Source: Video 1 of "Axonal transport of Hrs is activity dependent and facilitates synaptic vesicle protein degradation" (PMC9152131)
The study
The authors use live imaging of cultured rat hippocampal neurons (from E18 embryos) to study how Hrs, a protein of the ESCRT-0 complex that sorts membrane proteins for degradation, behaves in axons, and whether neuronal firing affects this.

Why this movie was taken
It is the control (vehicle, DMSO) recording, to be compared with neurons treated with bicuculline and 4-aminopyridine, drugs that raise firing. Neurons, 13-15 days in vitro, grow in microfluidic chambers that separate axons from cell bodies; they were transduced with lentivirus to express RFP-tagged Hrs. Single panel, greyscale, epifluorescence, 40x objective: bright signal is RFP-Hrs. The soma is to the right, outside the stated region of interest, so leftward along the axon is away from the cell body. One frame every 5 s, 50 frames; the printed clock runs from 0 to 245 s. No scale bar is visible in the frames supplied. The large bright objects at the lower edge are not identified by the paper.

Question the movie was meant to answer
How does the RFP-Hrs signal in the axon behave over about 4 min under control conditions?

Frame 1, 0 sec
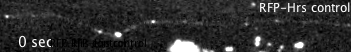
The axon carries RFP-Hrs in two forms here: a faint signal along the thin process, probably soluble or unresolved protein, and a few discrete puncta, probably Hrs gathered on endosomes. Two of the brightest sit close together where the axon dips, one lies a little nearer the soma, another marks the distal end, and the stretch toward the soma holds only dim spots.

From other work, Hrs binds the lipid PI3P on early endosomes through its FYVE domain, captures ubiquitinated membrane proteins and recruits the later ESCRT complexes, which bud this cargo into the endosome lumen for lysosomal degradation. Synapses lie far from the soma, where most degradative lysosomes reside, so the machinery and its cargo must travel. Axonal microtubules point their plus ends outward, so kinesins generally carry vesicles away from the soma and dynein brings them back.

The recording asks how much Hrs moves, and which way, at baseline activity in vehicle, for comparison with neurons driven to fire more. One frame cannot separate moving carriers from parked ones; bright puncta could be endosomes held at presynaptic sites, or clusters favoured by overexpression. The large saturated bodies beside the axon are unidentified and cannot be assigned to it.

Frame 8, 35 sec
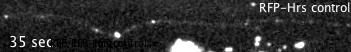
Over these 35 seconds most of the Hrs-bearing structures stay parked: the brightest punctum at the dip, the one nearer the soma and the distal one keep their places, apart from slight jitter. Such structures are probably tethered, perhaps at presynaptic sites, or held by motors that are inactive or pulling against each other, although large overexpression aggregates would also sit still.

Three weaker spots behave differently. The smaller dip punctum steps a short way distally within the first 5 seconds, then hovers and looks dimmer, so its motor engagement was probably brief. In the distal stretch a dim carrier creeps toward the soma in small, uneven steps, covering about half the gap between the two dip puncta. Ahead of it, a still fainter spot goes the same way faster: it crosses about one dip gap by 30 s, toward the smaller dip punctum, and is lost at 35 s. Both directions would fit dynein, but the fainter track rests on very weak signal and I hold it tentatively. Baseline movement so far is sparse, carried by dim structures, and mostly toward the soma.

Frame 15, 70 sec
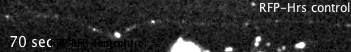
The dim Hrs carrier in the distal stretch keeps heading toward the soma, so I now trust the track more than I did at 35 s. It advances a little, nearly stalls from about 40 to 50 s, then covers most of its ground by 65 s and slows again. Since 35 s it has gained roughly two-thirds of the gap between the two dip puncta, and since 0 s a full gap. Halting progress that never reverses fits an endosome pulled by dynein, with pauses from obstacles, tethers or opposing kinesin. Diffusion is less likely over two successive intervals in one direction, though the weak signal limits certainty.

Far along the soma side, a punctum at the edge of view brightens at 45–50 s, and at 60 s a faint spot lies just distal to it, edging further from the soma by 70 s. A carrier has probably passed or pulled away from that site, which would fit kinesin.

The smaller dip punctum makes another short distal shift between 50 and 60 s, then holds, probably a brief, kinesin-favoured tug or a slipping tether. The bright dip punctum and its soma-side neighbour remain parked, so the brightest Hrs sites are still the least mobile.

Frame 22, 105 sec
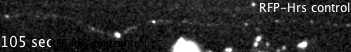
A faint Hrs carrier far along the soma side is now travelling away from the cell body. It pauses beside a dim parked spot at about 75–85 s, then moves on in steady small steps, gaining about two-fifths of the dip gap by 105 s. Even steps in one direction fit kinesin pulling a small endosome outward along plus-end-out microtubules, though the signal is weak and no motor is imaged.

The dim carrier in the distal stretch, which had been heading toward the soma, stops gaining ground: it stays near its 70 s position with only jitter, and by 105 s it barely stands out from the axon's faint signal. This pause far outlasts its earlier stall, so dynein has probably disengaged or been balanced by kinesin, or the endosome has met a tether. The fading could be Hrs leaving the membrane, but a small focus change would look the same.

The smaller dip punctum creeps distally by very little and looks weaker at 105 s. The bright dip punctum, the distal one and the clearest soma-side spots hold their places, which fits anchored endosomes or immobile overexpression clusters.

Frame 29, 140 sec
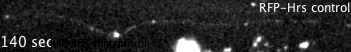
The soma-side carrier keeps running away from the cell body. It gains a little over half the dip gap with hardly a pause, and by 140 s it draws up beside a dim parked Hrs spot. Steady progress over two successive intervals makes kinesin-driven transport the likeliest reading. Around it, most Hrs sites stay anchored; the soma-side neighbour keeps its place but begins to dim after about 110 s.

The dim carrier in the distal stretch resumes its journey. From 110 s it edges toward the soma, gaining about a quarter of the dip gap by 140 s, although it is very faint in that last frame. That fits weak dynein pulling after a long pause.

Around 135–140 s the bright dip punctum and its smaller neighbour both shift very slightly distally. Moving together, they more likely report the axon flexing at the dip than two carriers engaging kinesin at once. On the soma side of the dip, a short stretch of axon stands out as a streak by 135–140 s, possibly an elongated carrier or Hrs spread along the process, though focus could explain it.

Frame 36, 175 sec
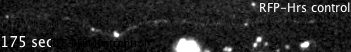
The soma-side neighbour, already dimming, loses its compact Hrs signal. It fades faster from 160 s, shifts slightly toward the soma, and leaves only faint spots by 175 s. One of these lies where weak signal had sometimes shown before, so division is not needed to explain it; Hrs leaving the membrane, or the endosome stretching, would also fit. A dim spot farther toward the soma fades out as well, while the clearest soma-side punctum brightens, so neither bleaching nor a whole-field defocus explains the loss, though a local focus change could.

At 145 s a spot appears just distal to the bright dip punctum, and by 155–160 s it has reached the smaller one, which then brightens. Hrs was probably carried from beside one site to the other. The bright punctum is too saturated to show whether it lost any.

The soma-side carrier now waits beside its dim spot, perhaps tethered. At the edge of view, a parked punctum slides toward the soma and leaves between 150 and 165 s. In the distal stretch the dim carrier gains about another quarter of the dip gap toward the soma, supporting renewed dynein pulling.

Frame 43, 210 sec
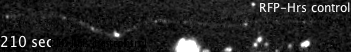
The Hrs carriers that move now mostly creep away from the soma. On the soma side, the carrier that had been waiting beside a dim parked spot sets off again after about 190 s and gains roughly a third of the dip gap by 210 s, leaving the parked spot behind. The two overlapped during the wait, so this is probably, not certainly, the same carrier; its unchanged direction suggests kinesin re-engaging after a tether or obstacle.

The carrier in the distal stretch holds until about 190 s, then backs distally by roughly a tenth of the dip gap by 210 s. Its travel is no longer one-way: probably kinesin is prevailing over dynein on the same endosome, or a tether is recoiling. The distal, bright dip and clearest soma-side puncta stay put, so stage drift is unlikely.

The soma-side neighbour does not regain its compact Hrs signal; faint spots linger near its site, supporting lasting dispersal over brief flicker, though local defocus remains possible. The smaller dip punctum holds its place while weak signal appears distal to it, too inconsistent to show a departing carrier.

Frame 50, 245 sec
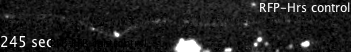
The soma-side Hrs carrier keeps travelling away from the cell body. It covers a little over half the dip gap, mostly between 210 and 230 s, then nearly stalls by 245 s. It dims at 215 s but reappears on the same line, so I take it as one carrier. Counting from its first appearance at 60 s, it has gone a little over two dip gaps outward, with one long wait and no clear reversal. That is the longest run in this axon and fits kinesin-driven transport between stops.

The carrier in the distal stretch stays near its 210 s position and weakens, so its backing up did not become a run. At the soma-side neighbour's former site, two faint spots alternate in brightness, with the one nearer the soma clearer at 225–240 s. Hrs stays dispersed there, and division remains possible but unproven.

The dip puncta, distal punctum and clearest soma-side punctum remain anchored. Over about four minutes at baseline, most Hrs sites were therefore stationary, while a few weak carriers moved slowly and haltingly, some toward the soma and at least one well away from it.

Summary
Hrs gathers on early endosomes, where, from other work, it sorts ubiquitinated membrane proteins for degradation. In axons, this machinery must be carried to and from distant synapses or held near them. Here most RFP-Hrs sites stayed anchored for 245 s: the bright dip punctum, the distal punctum and the clearest soma-side spot barely moved. The smaller dip punctum stepped distally, mainly within 5 s and again at 50–60 s, then nearly stayed put. The longest run went outward: from 60 s a faint carrier on the soma side travelled distally, waited beside a dim parked spot at about 145–190 s, and set off again, covering a little over two dip gaps by 245 s. In the distal stretch a dim carrier moved haltingly toward the soma until about 65 s, stalled, resumed at 110–175 s, then backed up slightly by 210 s. Between 145 and 160 s a spot probably moved from beside the bright dip punctum to the smaller one, which brightened. The soma-side neighbour dimmed from about 110 s, lost its compact signal by 175 s and did not regain it. Opposing dynein and kinesin, plus tethers, probably explain the halting movement; no motor was imaged.

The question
Under vehicle, axonal RFP-Hrs was mostly stationary, with a few weak, slow carriers moving in both directions and one making a long, interrupted run outward. The movie answers partly. Parking is clear: the main puncta keep their places from 0 through 70 and 140 to 245 s. Motility is well supported by the soma-side distal run (60–140 and 190–245 s), the distal-stretch carrier (0–70 and 110–175 s) and the smaller dip punctum's shift (0 versus 70 s). Whether the outward run is one carrier across its wait is probable, not proven. A faster somaward spot in the distal stretch (0–30 s) is tentative. No directional bias can be claimed from one axon and so few tracks. In the study's stimulated RFP-Hrs recording several bright carriers travel, and in its EGFP-Hrs control the clearest puncta mainly stay parked, but one axon each cannot show whether firing changes Hrs movement. Carriers too dim or too fast for 5 s sampling would be missed.

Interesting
1. The soma-side neighbour disperses, fastest at 160–175 s, leaving faint spots. Hrs may have left the membrane, or the endosome may have divided or stretched; weak signal at one of the later spots beforehand makes division less necessary. Signal loss is clear; the cause is uncertain, including local defocus. Imaging Hrs with a PI3P probe and a membrane cargo, in z-stacks, would separate these.

2. The axon just on the soma side of the dip brightens as a streak at 70 and 140 s. Hrs could be spreading along a tubule or released into the cytosol there; a bend passing through focus is equally plausible, and the neighbouring dip punctum is too saturated to show any exchange. Confidence is low. A soluble fill and a shorter exposure would test this.

3. The brightest sites moved least, while the travelling carriers were dim, and one carrier waited about 45 s beside a parked spot. Large Hrs clusters may be anchored at presynaptic sites, where Hrs and the related ESCRT protein CHMP2b are often found in such neurons (PMC11871287), or be overexpression aggregates. The pattern is moderately sure in this axon, its cause unknown. Endogenously tagged Hrs with a synaptic marker, plus FRAP to measure exchange, would distinguish them.

